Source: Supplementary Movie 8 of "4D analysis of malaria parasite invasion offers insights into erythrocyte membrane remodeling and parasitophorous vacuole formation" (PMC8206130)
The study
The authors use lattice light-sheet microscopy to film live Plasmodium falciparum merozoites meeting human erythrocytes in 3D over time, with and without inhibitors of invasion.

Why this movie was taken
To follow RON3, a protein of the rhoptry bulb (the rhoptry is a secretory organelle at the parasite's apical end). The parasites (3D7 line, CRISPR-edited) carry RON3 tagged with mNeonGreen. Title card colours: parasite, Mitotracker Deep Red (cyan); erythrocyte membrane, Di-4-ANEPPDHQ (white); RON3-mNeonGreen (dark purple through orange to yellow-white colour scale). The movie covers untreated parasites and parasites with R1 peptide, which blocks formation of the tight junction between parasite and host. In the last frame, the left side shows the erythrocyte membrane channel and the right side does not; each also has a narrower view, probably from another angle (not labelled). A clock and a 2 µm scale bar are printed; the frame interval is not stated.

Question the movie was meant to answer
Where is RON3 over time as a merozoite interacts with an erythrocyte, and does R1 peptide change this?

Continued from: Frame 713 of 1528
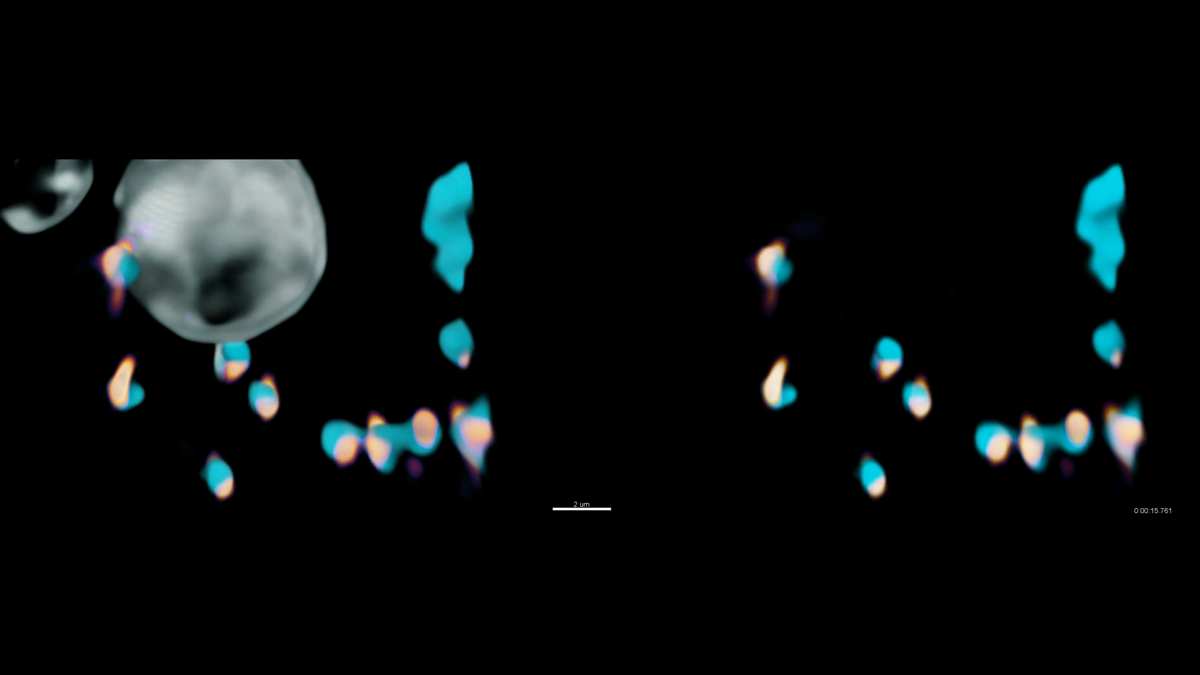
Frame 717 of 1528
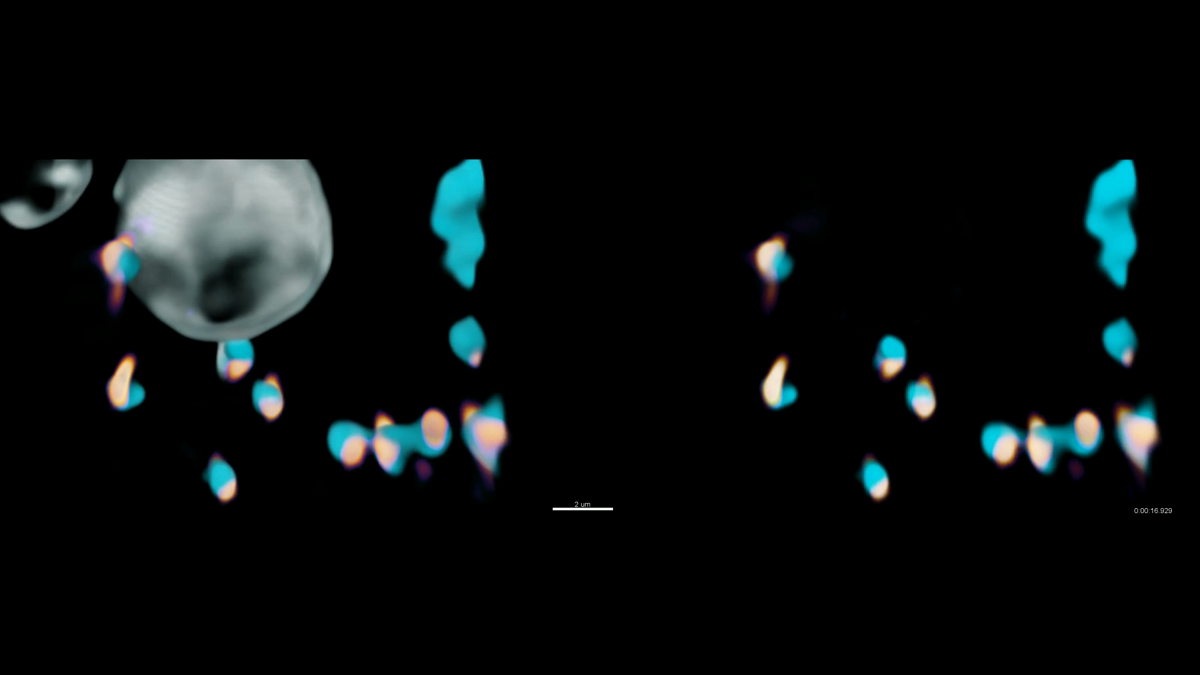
The R1-treated parasites and their host do not visibly change between 15.8 and 16.9 s. The attached merozoite keeps its MitoTracker side against the erythrocyte, its RON3 pointing away and the Di-4-ANEPPDHQ-stained strand along its flank. The second merozoite at the erythrocyte's side also keeps its pose and its RON3 tail.

Even the unattached merozoites, which tumbled and drifted earlier, hold exactly the same orientations, so this is most likely one recorded volume shown while the view zooms in, rather than real stillness. The strand and the RON3 tails therefore gain no independent support as a stable tether or as release, and motion blur remains possible for the tails. Stored RON3 is still compact in the attached parasite, and no new RON3 appears in or on the host, but the next volume is needed to test whether either contact lasts.

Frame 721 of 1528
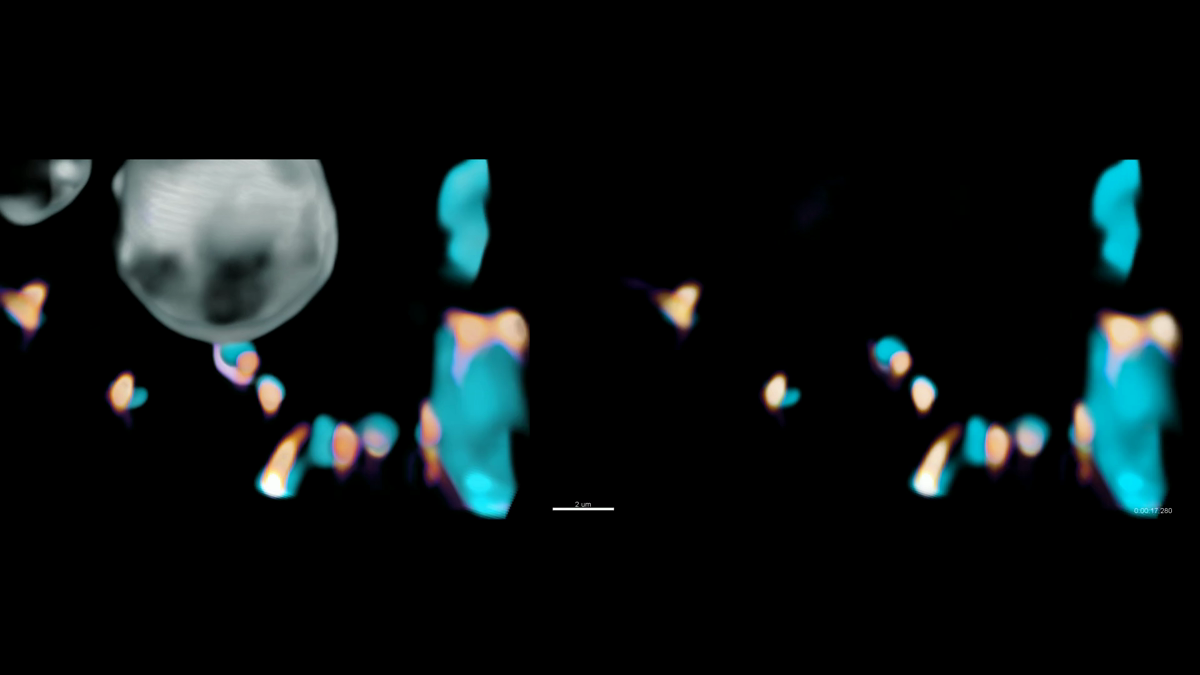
The R1-treated merozoites separate into one that holds its host and one that does not. In this new volume the merozoite at the erythrocyte's flank is gone. A parasite about 3.5 µm away may be the same cell, so its contact was probably weak or only chance proximity. It leaves no dent or new RON3 there, and the faint RON3-channel patch nearby stays without it, supporting background.

The other merozoite keeps its contact site, with MitoTracker against the host and RON3 facing away. The membrane strand persists and now curves farther around toward the RON3 end, which strengthens the idea of host membrane held near the apex. Its tint could mean some RON3 lies along it: the membrane-free view shows only a very faint RON3 fringe on that side, and free parasites have similar halos, so transfer is unproven. That RON3 body looks smaller, though a turn could explain this.

The free parasites rearrange, confirming that the earlier stillness was display. A large MitoTracker mass carrying several RON3 bodies, perhaps clustered merozoites or schizont remains, has entered from the volume's edge.

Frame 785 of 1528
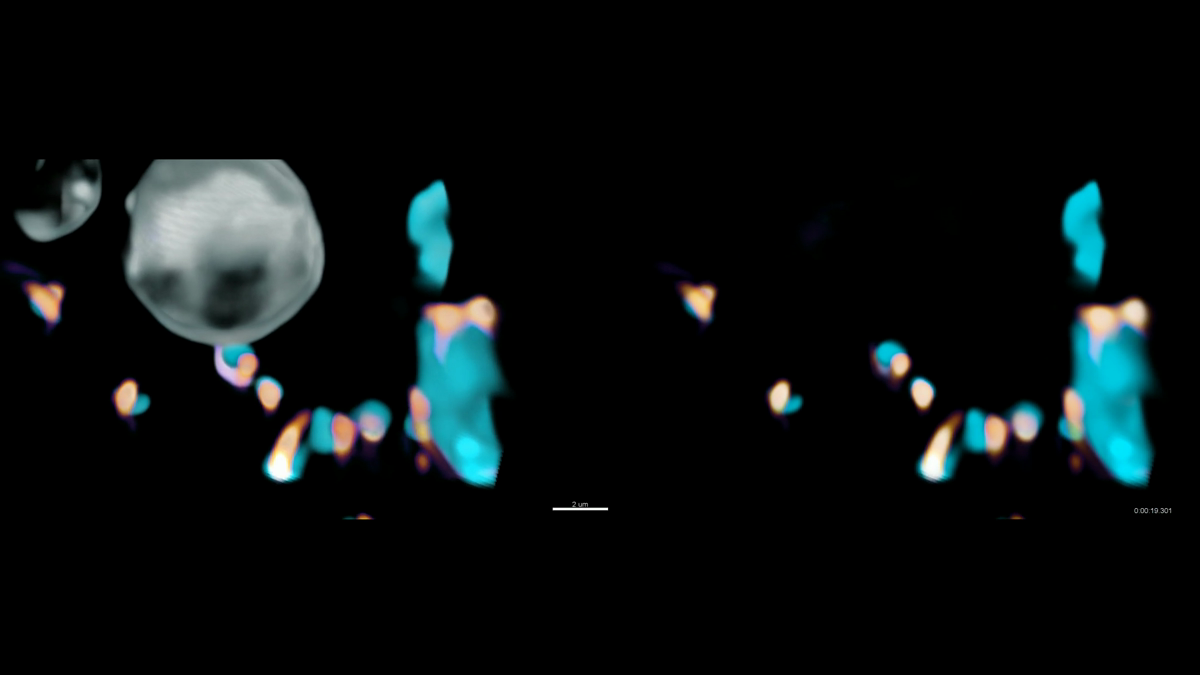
The R1-treated parasites and their host show no resolvable change between 17.3 and 19.3 s. Attached and free merozoites alike hold the same poses while the view zooms in and back out, so this is the same volume as before and adds no time to the attachment. The host stays smooth, without spikes, which is uninformative this early.

The attached merozoite still has compact RON3 pointing away from the host. The very faint RON3 fringe along part of the membrane strand gains no independent support, and similar halos around free parasites' RON3 make blur likelier than transfer.

The large MitoTracker mass slips out of and back into view only because of the zoom, but its entry was real: one volume earlier the same part of the field held only single merozoites. At roughly 3 by 7 µm and still cut by the edge of the volume, with several RON3 bodies, it is far larger than one merozoite, fitting a schizont or unseparated cluster with bulbs still loaded.

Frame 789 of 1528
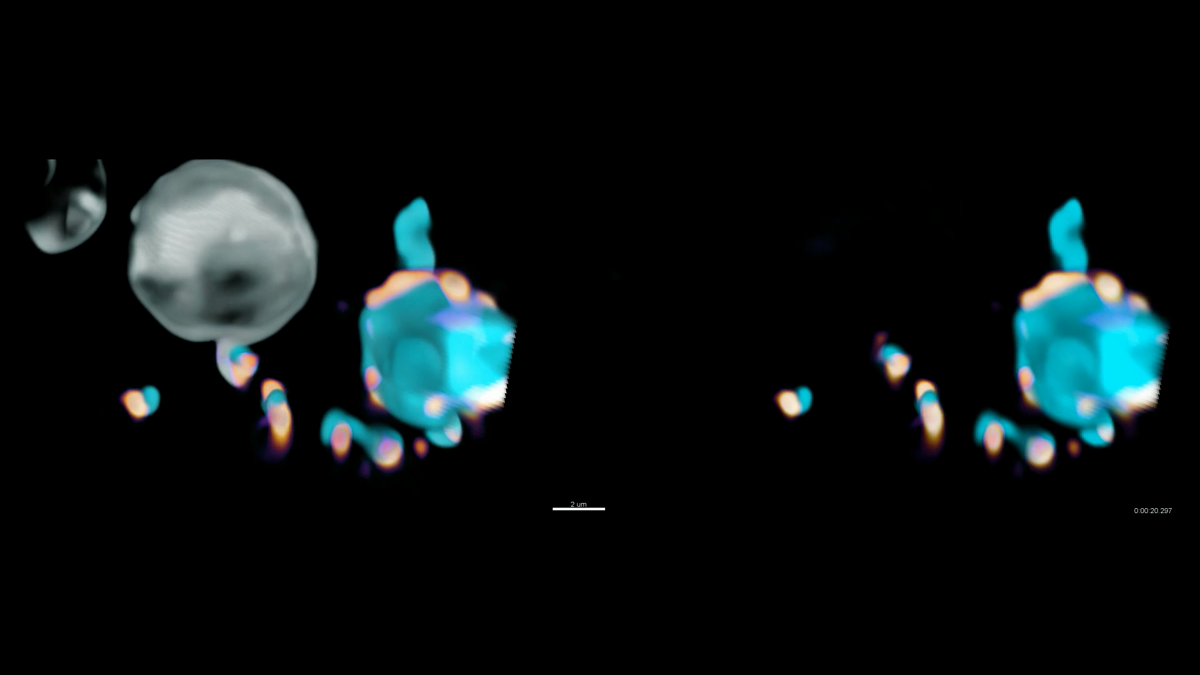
The attached R1-treated merozoite keeps its grip on the host in a genuinely new volume, and its RON3 store is still compact. Its MitoTracker side stays nearer the erythrocyte and its RON3 points away. The Di-4-ANEPPDHQ strand is now straighter, broader at its base and about 1.7 µm long, ending beside the RON3 body, which favours a tether of host membrane held near the apex over a fold lying on the parasite.

In the membrane-free view, a faint RON3-channel speck appears near the base of that strand. It is the best-placed candidate so far for RON3 reaching the host, but it is seen in one volume and resembles specks elsewhere, so I would not call it secretion.

The large MitoTracker mass now spans about 6 µm, too fast for growth, so it has probably turned or drifted farther into the volume. RON3 bodies dot its rim, fitting a schizont or unseparated merozoites with apices facing outward.

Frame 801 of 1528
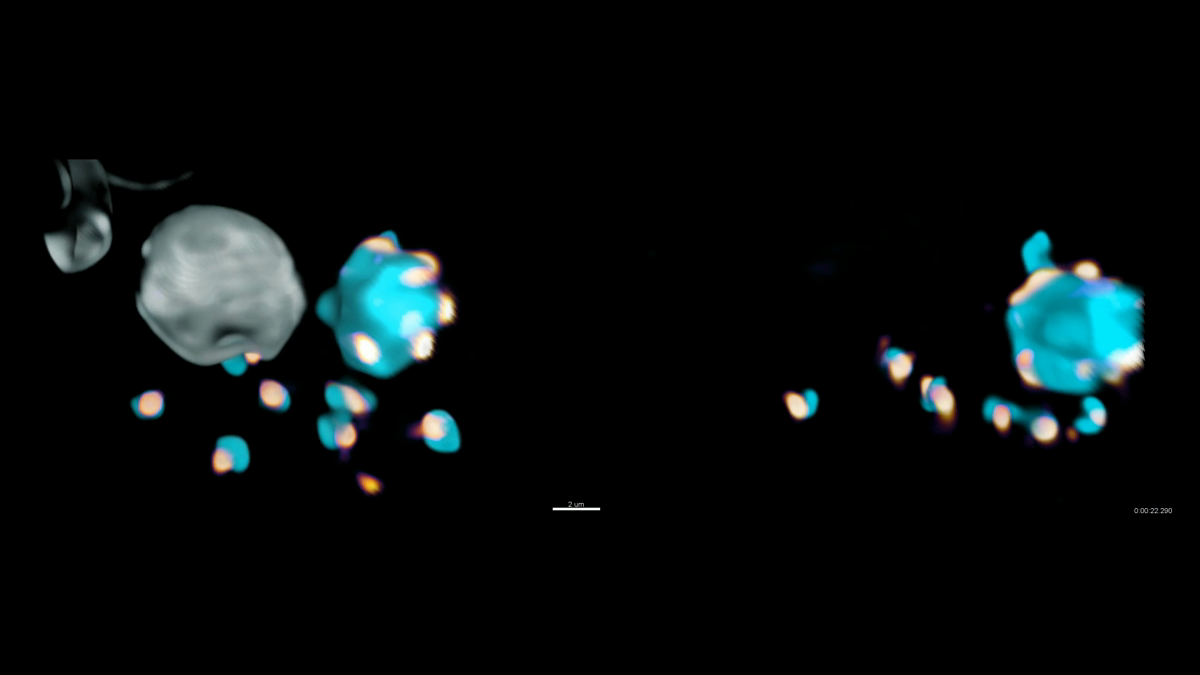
The attached R1-treated merozoite keeps its place on the host, but its membrane strand and most of its RON3 are now out of sight. In a new volume, first shown by 21.8 s, the roughly 1.7 µm strand is no longer visible, and the merozoite is half hidden behind the erythrocyte's edge beside a notch and a raised lip. The view itself is now tilting toward the erythrocyte's rim: its outline shortens even while one volume stays on screen. The strand may have shortened and drawn the parasite in, but the tilt alone could hide both, and the notch may be one of the dark surface patches seen edge-on. In other work, deformation persists when AMA1–RON2 binding is blocked (PMC11441699), so even a real pull would not mean junction formation or entry.

Only a small piece of its RON3 shows, and the membrane-free view still displays the previous volume, so hiding cannot be distinguished from discharge. Free merozoites keep compact stores.

The large MitoTracker mass now looks nearly whole, about 5–6 µm across and knobbly, with RON3 bodies spaced over its surface. This strengthens the reading of clustered merozoites or a late schizont with apices outward.

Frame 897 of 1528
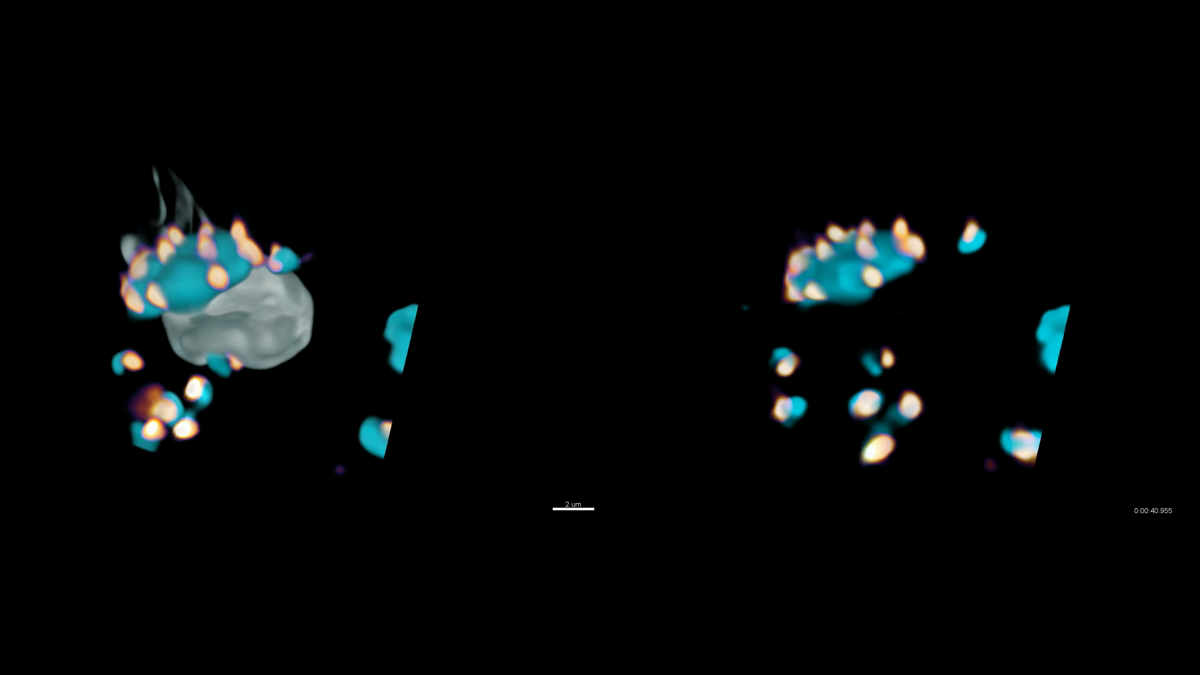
The attached R1-treated merozoite keeps its site on the host for almost 20 s more, and its RON3 remains a compact body. The membrane-free view has caught up with the hidden pose and still shows that body beside MitoTracker, so it was hidden, not discharged. It looks smaller than most free stores, so partial release is possible, but no RON3 shell or clear patch appears in the host.

The erythrocyte looks lower and more creased from about 25 s mainly because the view keeps tilting from its face to its rim; its width holds at about 7.4 µm. Gentle folding may contribute, but there are no spikes.

Several free merozoites show RON3 tails pointing the same way in one volume, then lose them, favouring motion blur over secretion. Another merozoite has reached the host's opposite edge, compact RON3 one volume earlier but mostly a faint tail now; its store may simply face away.

The large parasite cluster overlaps the host, partly through the tilt, but also by drifting across in steady steps of about 2 µm per volume at first. A dozen or so RON3 bodies remain loaded, so nearness to a host alone does not empty them.

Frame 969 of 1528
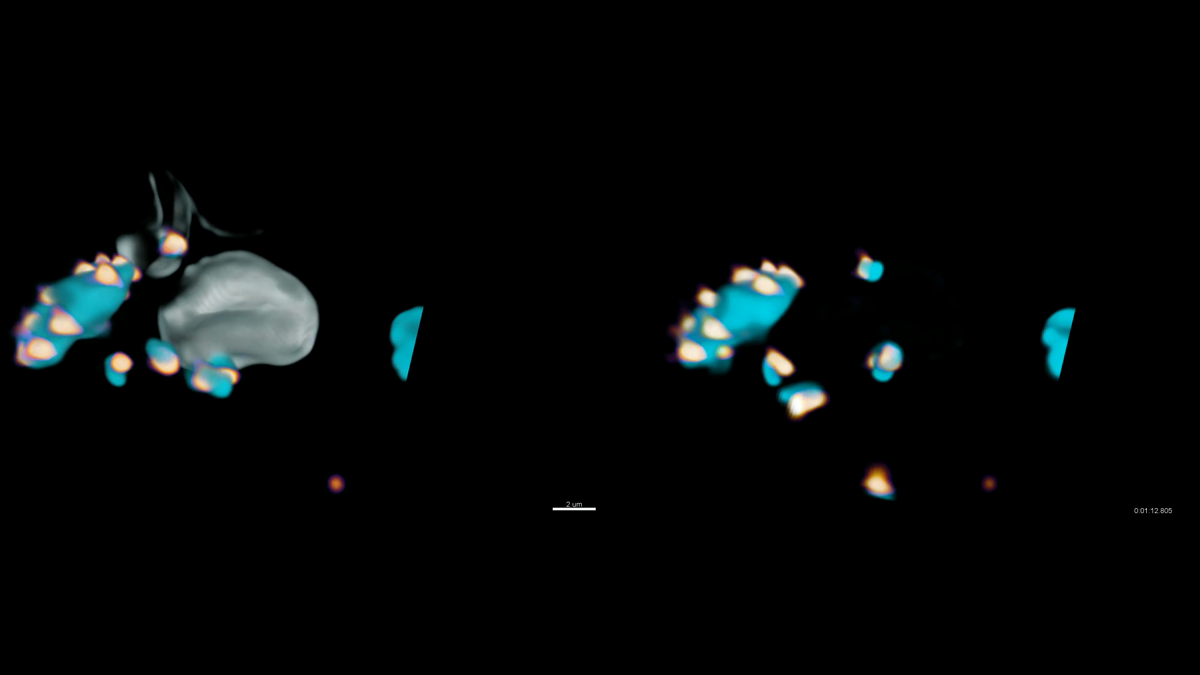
The R1-treated merozoite stays attached to its host without entering or visibly discharging RON3, so its contact has now lasted over a minute, longer than a typical invasion. Its mitochondrion and small RON3 body lie mostly side by side along the erythrocyte edge. That body is smaller than most free stores but does not steadily shrink, which argues against continuing release; an earlier partial release remains possible. No RON3 shell or clear patch forms in the host. This fits adhesion without a junction, though the side-on pose leaves apical engagement uncertain.

The merozoite at the opposite edge regains a bright, compact RON3 body by 49 s, confirming that its store had been turned away, then seems to wander around and over the host without settling. Another merozoite, also loaded, comes alongside by 1:07 and overlaps the attached one at 1:10 and 1:13, so from here the two are hard to tell apart.

The view is now nearly still, and the host shows a broad fold without spikes, its outline flexing slightly between volumes. The parasite cluster moves off it, its RON3 bodies still full.

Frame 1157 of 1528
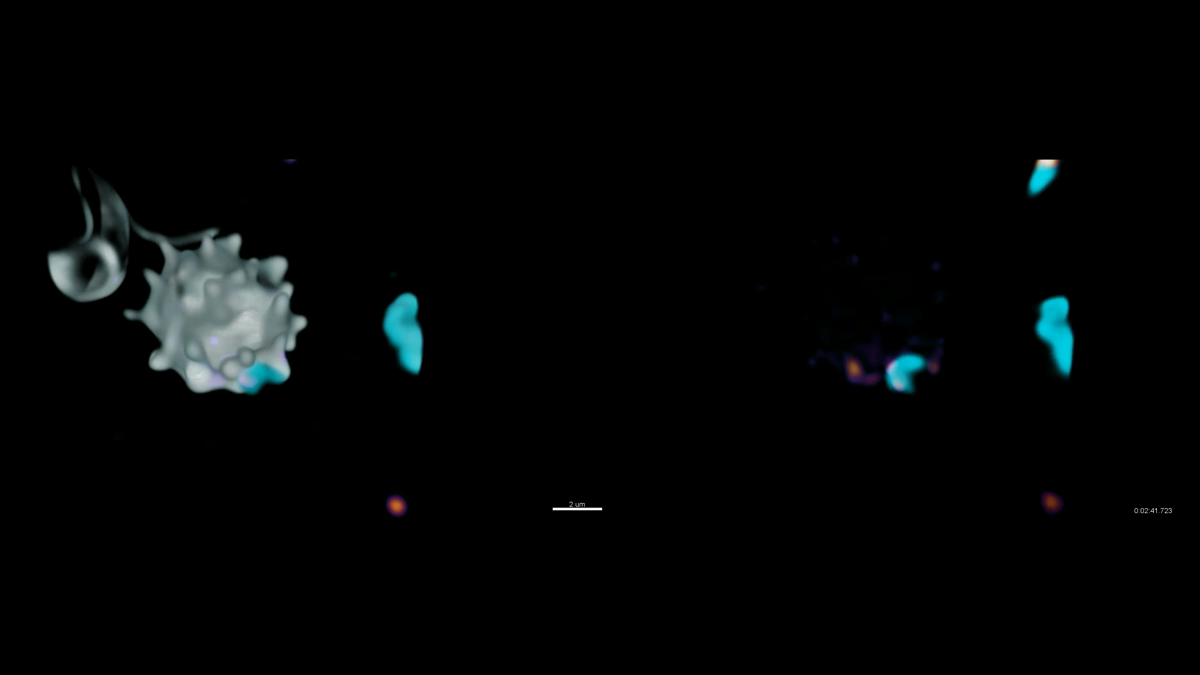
An R1-treated merozoite at the contact site now appears to discharge its rhoptry bulb while still outside its host. Two merozoites overlapped there at 1:13; at 1:16 the one at the original site shows no RON3, probably turned away, and from 1:19 only one remains, so it could be the long-attached cell or the newcomer. Host membrane bulges over it at 1:19 and 1:24, and a short RON3 streak appears on the host at 1:22. Its small RON3 body points into the erythrocyte at 1:27, is a small tip by 1:43 and is almost gone by 1:48, leaving traces at the host-facing end. RON3 threads then persist beside the contact, and at 2:41 the strongest patch lies about 2 µm from the mitochondrion. A nearby free merozoite stays bright to 2:30, so bleaching is unlikely.

No RON3 shell forms, and MitoTracker stays at the host's edge. Bulb release therefore probably does not need the AMA1–RON2 junction, agreeing with other work (PMC11441699), but vacuole formation does. Whether RON3 lies in or beneath the host membrane is unresolved.

The erythrocyte sprouts blunt projections by about 1:54 and is spiny all over by 2:27. This echinocytosis follows the first RON3 on the host by about half a minute, fitting a response to secreted material or ion flux, not entry.

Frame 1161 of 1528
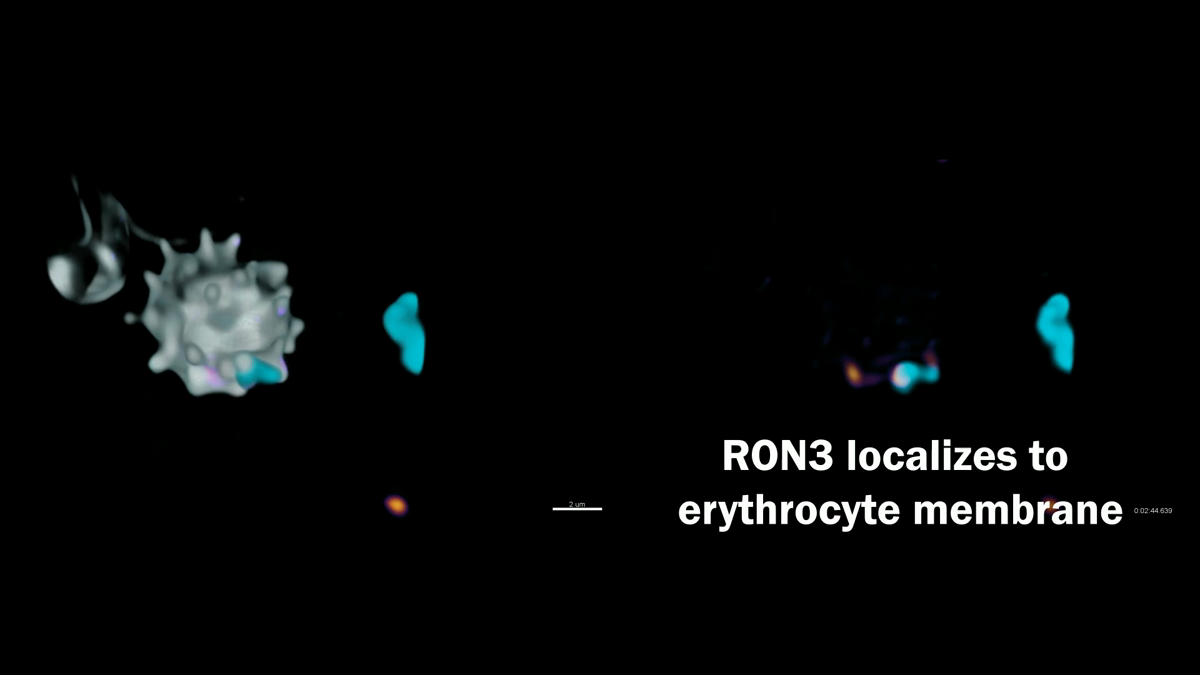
The RON3 released by the R1-treated parasite stays with the host as discrete deposits. In a new volume at 2:44, the strongest patch still lies about 2 µm from the parasite's MitoTracker, although that signal has changed from a C shape to a round body with a side lobe. A thin RON3 band and a weaker patch on the other side follow the erythrocyte's margin, whereas specks farther away shift or fade and may be noise.

The on-screen label assigns this RON3 to the erythrocyte membrane. Its position fits, but protein just beneath the membrane would look the same. In other work RON3 has three predicted membrane-spanning segments, and a fragment of it binds erythrocytes (PMC4295329), so deposits that stay put are plausible. It may also be held in secreted membrane, like the rhoptry-derived vesicles seen in *Toxoplasma* when entry is blocked.

Pale overlap on the MitoTracker signal suggests some RON3 remains with the parasite, so discharge may be incomplete. The host remains spiny.

